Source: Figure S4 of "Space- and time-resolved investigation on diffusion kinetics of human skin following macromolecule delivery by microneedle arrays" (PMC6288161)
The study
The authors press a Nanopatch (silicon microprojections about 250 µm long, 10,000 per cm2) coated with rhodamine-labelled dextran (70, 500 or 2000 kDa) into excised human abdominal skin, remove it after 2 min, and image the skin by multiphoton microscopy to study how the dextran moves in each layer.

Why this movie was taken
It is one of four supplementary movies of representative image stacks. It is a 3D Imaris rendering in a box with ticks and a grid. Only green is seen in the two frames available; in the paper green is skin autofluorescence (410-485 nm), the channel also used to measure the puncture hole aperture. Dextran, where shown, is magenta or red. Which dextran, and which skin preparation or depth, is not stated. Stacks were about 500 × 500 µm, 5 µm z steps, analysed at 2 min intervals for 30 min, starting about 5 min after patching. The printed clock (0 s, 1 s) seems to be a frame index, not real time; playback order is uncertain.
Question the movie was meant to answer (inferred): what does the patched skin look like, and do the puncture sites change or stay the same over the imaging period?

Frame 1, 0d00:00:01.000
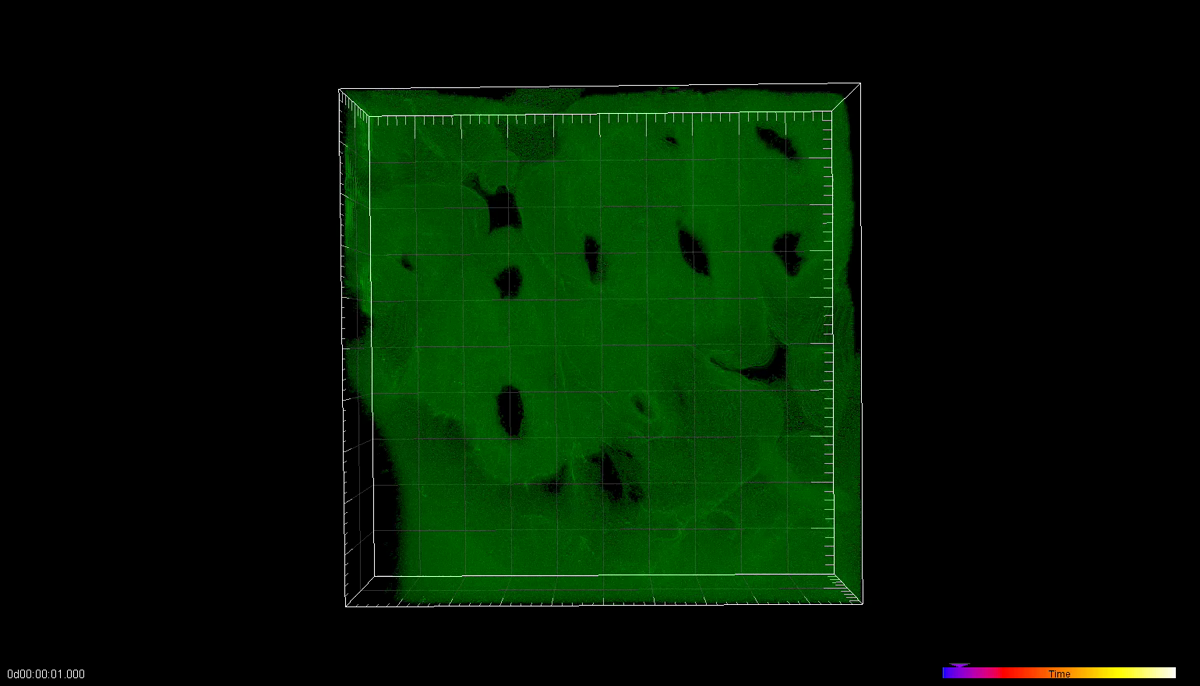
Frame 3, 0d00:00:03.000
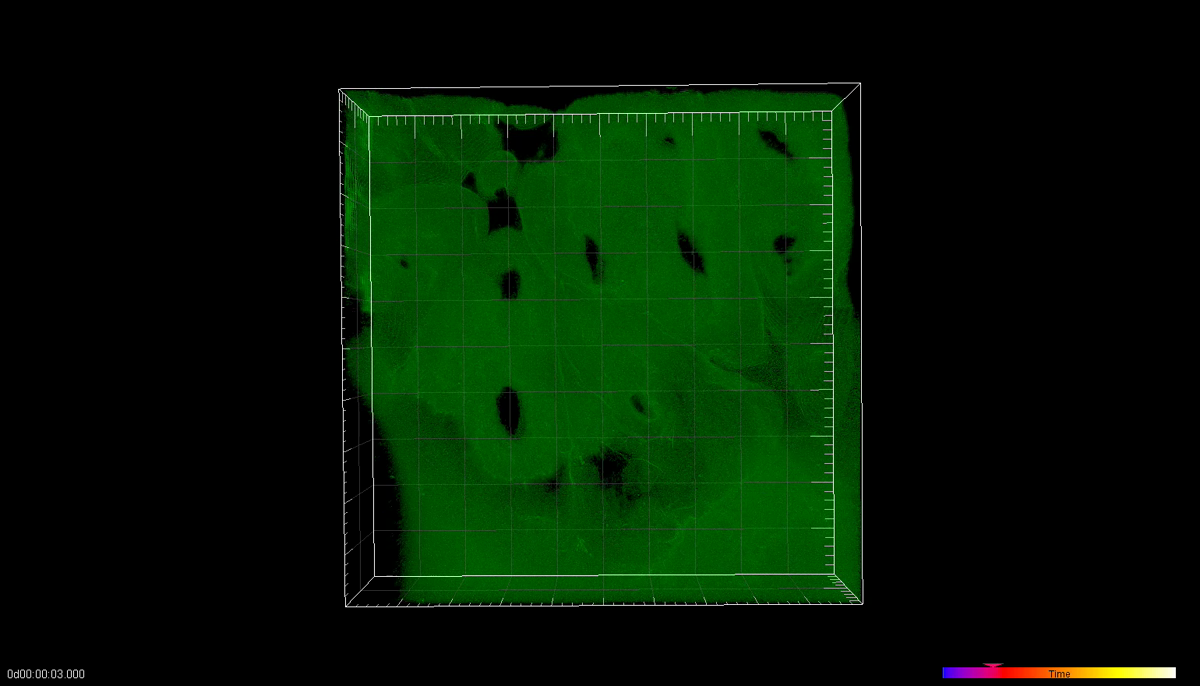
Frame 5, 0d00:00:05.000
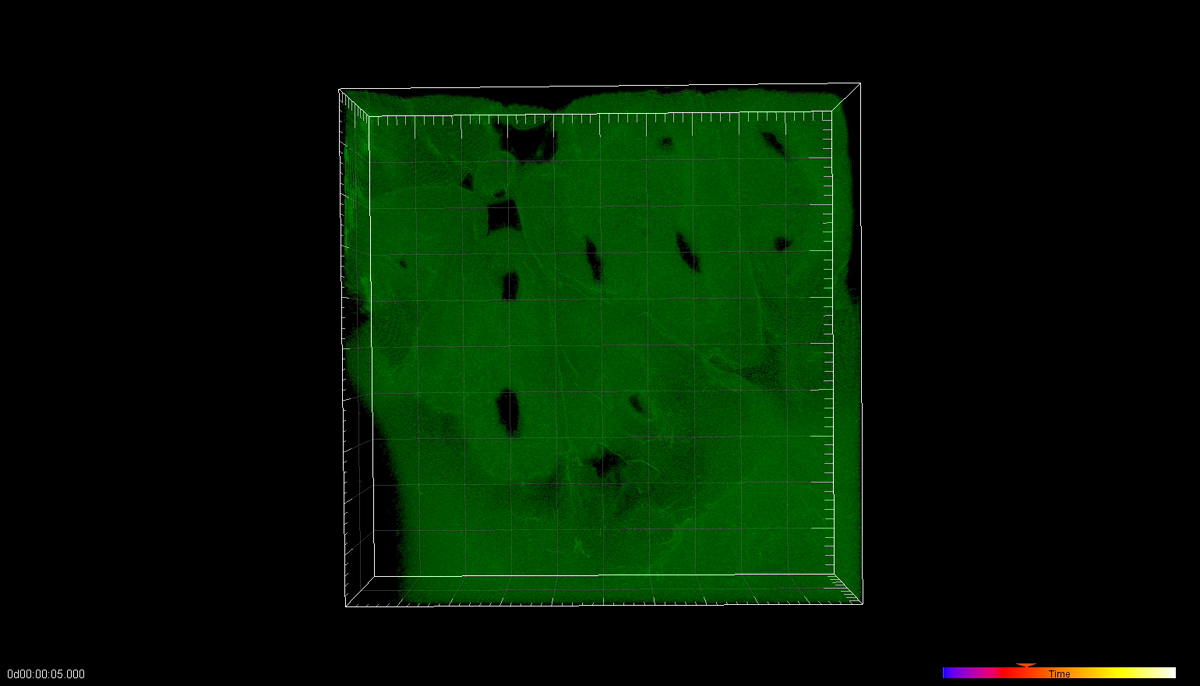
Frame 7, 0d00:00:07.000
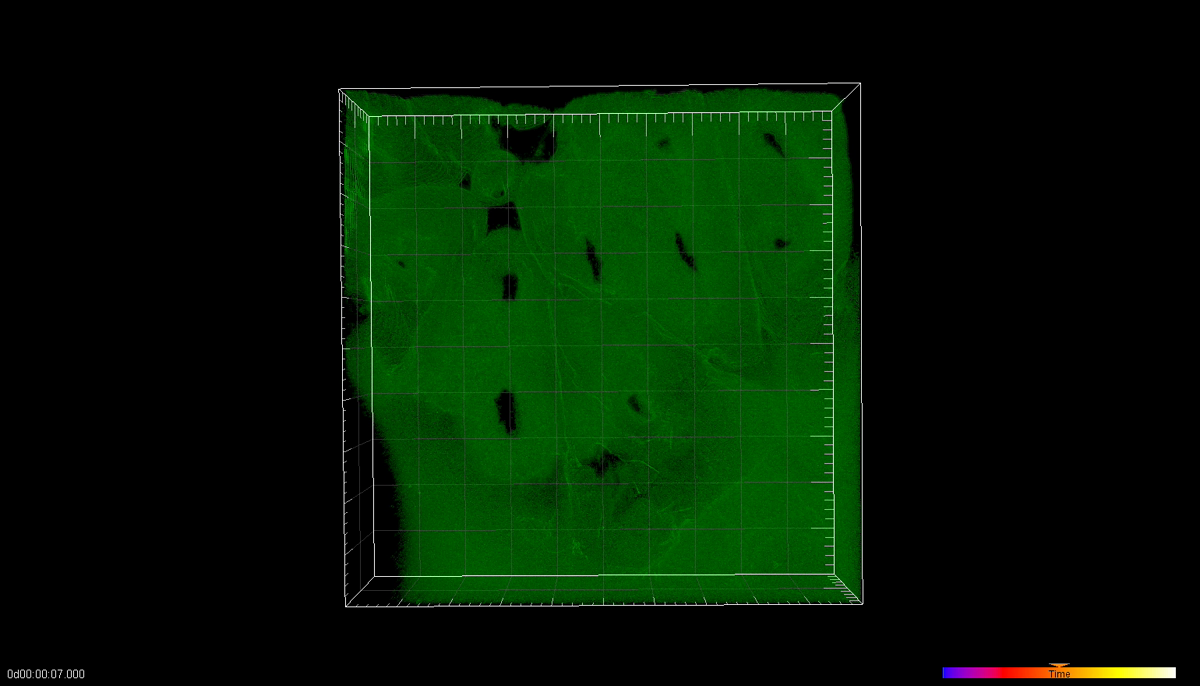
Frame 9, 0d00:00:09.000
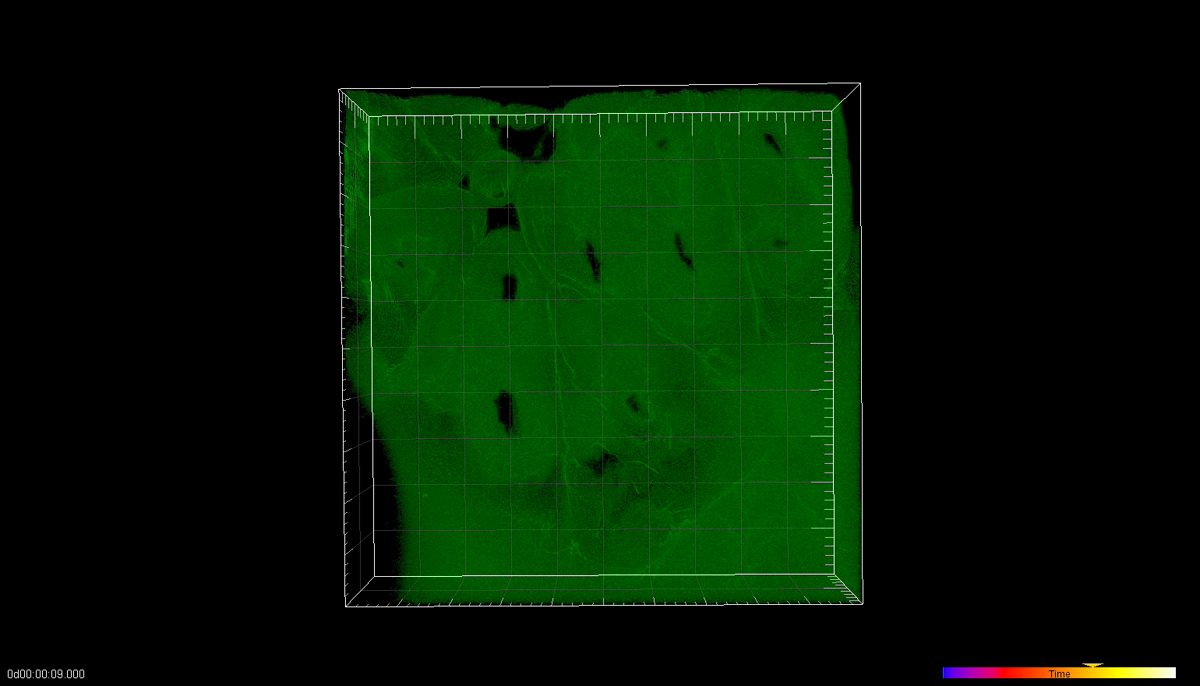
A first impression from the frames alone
Puncture loss follows a gradient across the skin, not initial wound size. Frames show the ragged hole at the end of the upper row starting almost as large as the lower slit (frame 15, clock 0) yet vanishing. The slits next to it grey and thin in order of distance, and the lower slit on the far side stays dark and open. The branched furrow and the tissue margin beside the lost punctures level and rise over the same period. Inference: uneven swelling, relaxation or tilt of the sheet sets apparent aperture, so an average hole aperture could mix real recoil with depth change. It is too fast for cell migration.

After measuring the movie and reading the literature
Skin punctures close unevenly within thirty minutes
In one piece of human skin pricked by a microneedle patch, three large holes on the right shut almost completely within about 30 minutes while three on the left stayed partly open, for a reason the movie cannot settle.

The decisive test cannot be run: aperture at fixed depth below each hole's rim needs the raw z stacks. There is also no unpatched control and no second specimen. What follows concerns six large holes, plus three tiny ones, in one piece of excised human skin. The supplement calls S1-S4 a representative stack, and their shared layout indicates one specimen.

Seen: closure is uneven. Three of three large right-hand holes end at 0-6% of early area and three of three left or middle ones at 16-42%, at two of three thresholds; at the strictest, one middle hole is lost too. Two holes of similar starting size, 1035 and 1128 px, end at 0 and 430 px. Half-closure time follows left-right position (rho -0.99, exact p 0.006, stable to dropping any hole). Distance from the right furrow is weaker (rho 0.81, p 0.072), so the furrow itself is not shown to matter. The tests are post hoc.

Against a general rule: with all nine holes position is no longer significant and initial size is. In the perspective view only the three-against-three split repeats; the finer order does not, and a tiny hole near the furrow stays open.

Untested: the cause. The first reader proposed levelling or tilt. The box walls give a crude height gauge at the borders. Level with the vanishing hole, the outline is still until a featureless front arrives at clocks 7-9, when that hole had lost about nine tenths of its area. Elsewhere the outline moves 2-6 px of about 26, in inconsistent directions. That weakens tilt as the main cause without excluding height change at each hole. One upper hole shortens more than it thins, as a rising floor would make it, and cores grey late, so haze or blur may finish the job. The right furrow greys uniformly, unlike the early edge-in closure of the ragged hole.

My preferred reading, about 45%, is passive relaxation or swelling of channel walls, uneven because local fluid or contact conditions differ; saturated dextran retreats from the lower right over the same period. Uneven original depth is a live rival.

The paper says it characterised aperture and averaged four to five holes away from flooded furrows; none of its seven figures plots aperture. The nearest paper opened reports resealing of microneedle channels in pig ear over hours. What remains new is small: minute-scale differences between neighbouring holes in one specimen, and a caution about averaging.

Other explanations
1. Local tilt, levelling or z drift changing sampled depth (first reader's idea), 25%. For: outline shifts of 2-6 px; G shortening. Against: shifts are inconsistent in direction and absent beside A. If holes copied the 15 degree tip, A's 36 px loss (near 38 µm) would need over 130 µm; real holes may not copy it, and height at each hole is unmeasured.
2. Uneven original depth or lumen shape, shallow or oblique holes filling first, 18%. For: penetration 149 ± 49 µm; A is ragged; tiny holes vanish in S4. Against: half-time follows x. Not testable in a projection.
3. Haze over the holes, 9%. It fits the right furrow, the upper-left furrows clearing at clocks 1-2, and late greying. Against: early closure with black cores.
4. Display, threshold or playback order, 3%. Against: steady histogram; three thresholds; clock. For: C's outcome depends on threshold and view.

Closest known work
PMC7075281 (opened at closure passages), nearest: OCT and multiphoton imaging of dissolving-microneedle channels in pig ear, shallower at 4 h and nearly resealed at 24 h. Same: passive closure in excised skin. Differs: hours, needles left in, no hole-by-hole map in the passages read.
PMC6288161 (opened): source; measured aperture as a correction, reports no values.
PMC7609754 (abstract only): micropore lifetime in people by impedance over days.
PMC6789026 (abstract only): mechanical stress from microprojection arrays.
Left as new: only a minute-scale difference between neighbouring holes, in one specimen. Six title-and-abstract searches of open papers returned no such case.

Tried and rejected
- Tilt as cause of upper-left furrows emptying while the right one fills: the outline there changes within one or two frames, more like haze clearing.
- In-plane squeezing of the right side: only clocks 8-14 usable, common drift.
- 'Independent of initial size' as a general rule: fails with all nine holes.
- 'Small holes vanish wherever they lie': holds for 3 of 3 in S4, but H stays open in S2.
- 'S2 gives the same ranking', from my first draft: withdrawn; only the 3-against-3 split repeats.
- First-draft asymptotic p values: replaced by exact permutation.
- First top-edge profile hit the frame line (constant 84); redone.
- Positive control: the outline method registered the upper-left furrow opening (89 to 108) and the front (849 to 859).

